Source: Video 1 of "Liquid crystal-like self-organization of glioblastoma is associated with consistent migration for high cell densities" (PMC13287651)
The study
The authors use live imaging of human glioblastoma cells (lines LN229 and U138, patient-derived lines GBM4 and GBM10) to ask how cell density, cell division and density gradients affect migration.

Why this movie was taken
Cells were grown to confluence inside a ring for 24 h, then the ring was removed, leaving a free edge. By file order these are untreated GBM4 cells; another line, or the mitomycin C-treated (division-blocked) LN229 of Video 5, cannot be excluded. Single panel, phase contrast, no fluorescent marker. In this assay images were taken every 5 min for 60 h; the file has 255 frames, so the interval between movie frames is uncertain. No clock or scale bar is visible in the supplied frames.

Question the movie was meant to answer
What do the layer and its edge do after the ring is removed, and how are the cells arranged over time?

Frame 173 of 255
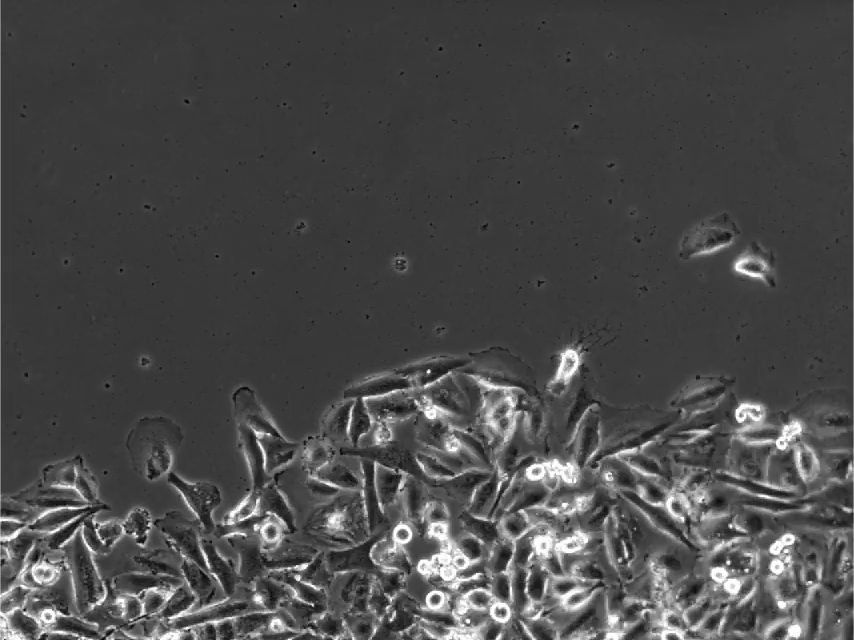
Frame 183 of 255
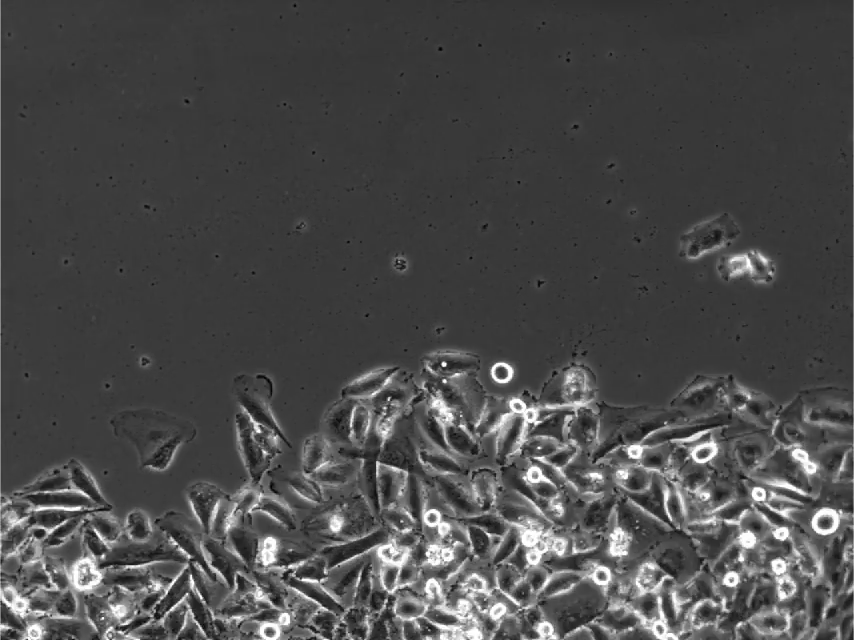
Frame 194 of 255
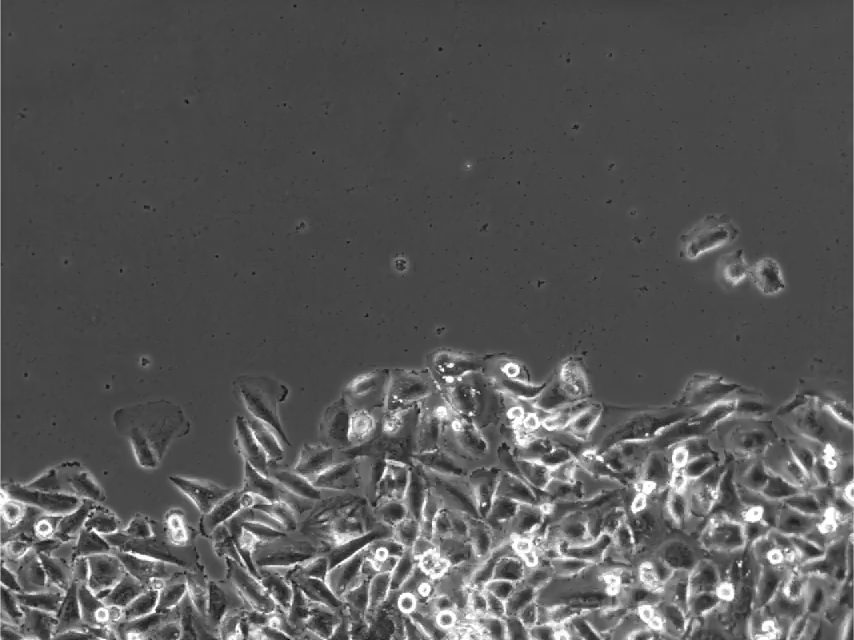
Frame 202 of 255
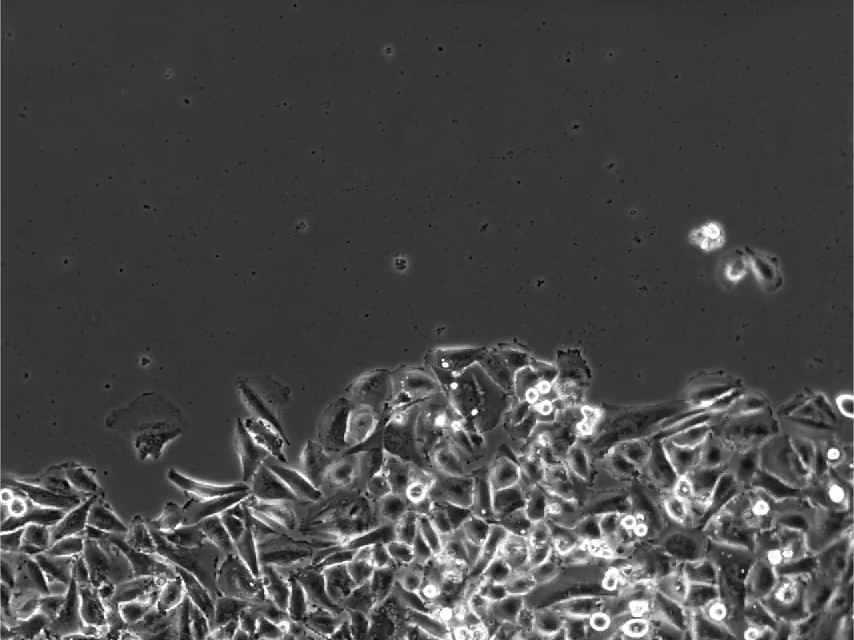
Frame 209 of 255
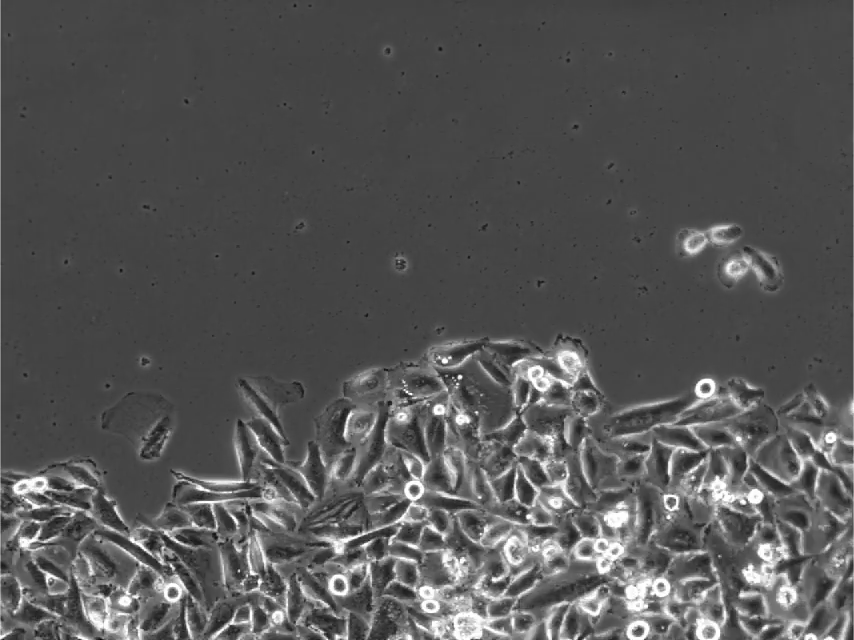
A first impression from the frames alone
The multicellular finger regrows over the ground the failed leader abandoned. The leader contracts by 173 and leaves branched retraction fibres on the substrate, still faintly visible through about 196. By 202 a dark ruffled lamella pushes into that same patch, and by 233-244 the only strong finger on this part of the margin grows through it. Retraction fibres and matrix left by migrating cells are known from other work to guide later cells. Here the failed leader may have primed a path, so its stall need not have been wasted. A pre-existing density or traction hotspot at the same place is an equally simple explanation.

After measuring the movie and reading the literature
Cell finger refills ground a leader gave up
Once, in one movie of spreading brain-tumour cells, a leading cell snapped back and left fine threads on the dish, and a finger of cells later grew over that patch and beyond it; whether the threads helped was not tested.

What could not be tested comes first: no footprint was removed, matrix stained or traction measured, and collapses were not catalogued. The evidence is one event in one movie.

After the ring is removed, one cell breaks out of the glioblastoma layer from about frame 95 with a large, thin lamella. Between frames 169 and 170 it contracts, and by 171-173 it has left branched retraction fibres. The masked edge falls back 35-40 pixels, exposing 4,676 pixels of visited ground. A ruffled lamella enters at 195-202; the patch is 52% covered at 217, 84% at 226 and 99% at 255, and the finger ends about 50 pixels beyond it. The event is not drift or a splice. The observation is real: 1 of 1 collapse followed.

Two details change its meaning. The leader's granular body remained as a stump, and the new lamella appears to belong to a flat neighbour (by eye). Only 30-55% of the newly covered local area lay on the old footprint from 205 onward.

Did the footprint prime the path? For: the neighbour's edge sits on the fibre stubs at 185-194 before the ruffle expands; the footprint was covered before nearby virgin ground at equal distance; and vacated ground was re-covered above virgin ground, after adjustment, in 4 of 4 other exclusion movies. Against: in this movie the adjusted excess spans zero; the tip moved about 0.75 pixels per frame inside the footprint and about 3.3 while leaving and just past it, although it slowed later; the left part filled before the right, towards which the fibres splay; and the rear track of 1 detached leader stayed bare for about 80-90 frames. The positive movies are mostly near ceiling, and an active edge or rejoining cells would give the same excess.

My preferred account, an active sector moving forward again, is inference (about 65%). Cell flow rose with the leader, dropped in the stall and rose to 1.48. But crowding does not single out the site: bright-cell fractions were as high before the leader and higher to the right, where the edge moved even faster at the end. A hotspot before the leader is unsupported for speed: the site was slow in frames 1-90.

The source paper, in the part read and in Figs 1 and 4, reports area, speed and density gradients, not leader collapse; later text and Supplementary Fig 6-9 images were not opened. Footprint and fibre-track guidance is known. What is left is one descriptive instance.

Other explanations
1) Footprint priming by fibres or matrix as a contributing cause (about 0.25). For: the neighbour's edge touches the fibre stubs at 185-194 and the ruffle expands there at 195-202 (1 event); earlier cover than nearby virgin ground; adjusted excess in 4 of 4 other movies. Against: tip fastest on leaving the footprint; left part filled before the right, towards which the fibres splay (81% vs 47% at 222), although the left also lies beside the advancing shoulder; main-movie interval spans zero; 1 of 1 detached leader (x~150) left a rear track bare for about 80-90 frames, by eye, but that is a trail without visible fibres, not a collapsed lamella. 2) Hotspot existing before the leader: in frames 1-90 the site advanced only 0.29-0.44 px/frame against 0.97-1.10 at x 340-500, flow 0.27-0.36, so unsupported for speed; density and traction before emergence untested. 3) Mitotic rounding and respreading along own fibres (about 0.05): bright rounding at 170-175 fits, but the cell turns granular and blebby and no clean daughters were seen. 4) Drift, splice or segmentation artefact: rejected for the event itself (11 and raw frames in 4, 5).

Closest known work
Nearest opened: PMC8257581, single MDCK cells leave long-lived fibronectin/laminin footprints and favour visited ground, shown with conditioned substrates; same idea, but isolated cells, with a role in collectives only anticipated. PMC10431708 (opened): branched tracks from fibroblast retraction fibres last for days and steer cancer cells; same kind of structure, deposited by another cell type, with guidance shown. Abstracts only: PMC6110746, followers select leaders at an epithelial margin; PMC7614879, retraction fibres as memory in dividing cells; PMC9091308, hyaluronan-coated vesicle trails. What is left as new: one descriptive instance of a leader's collapsed lamella being grown over by a multicellular finger; guidance is not shown.

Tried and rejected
First front segmentation failed, redone with checked contours. The list of front retractions was mostly narrow edge or detachment artefacts and was not used as a catalogue, so no rate of fingers per collapse exists. Pooled coverage in the main movie looked strong (0.72 vs 0.40 at equal distance; 0.96 vs 0.05 at 40-80 px, but from 2 time points); after adjustment 0.39 (-0.53 to 1.48). Without the finger site it is 1.25 (-1.39 to 5.95), and without the detached leader too 0.85 (-1.50 to 6.51), so the finger is not what drives the pooled value. Fibre-pixel cover time (median 214 vs 216 for the whole footprint and 222 for x>=575) is uninformative, as these pixels are barely above dust. Rounded-cell build-up as a driver: dropped, since the fraction was as high before the leader and higher elsewhere.

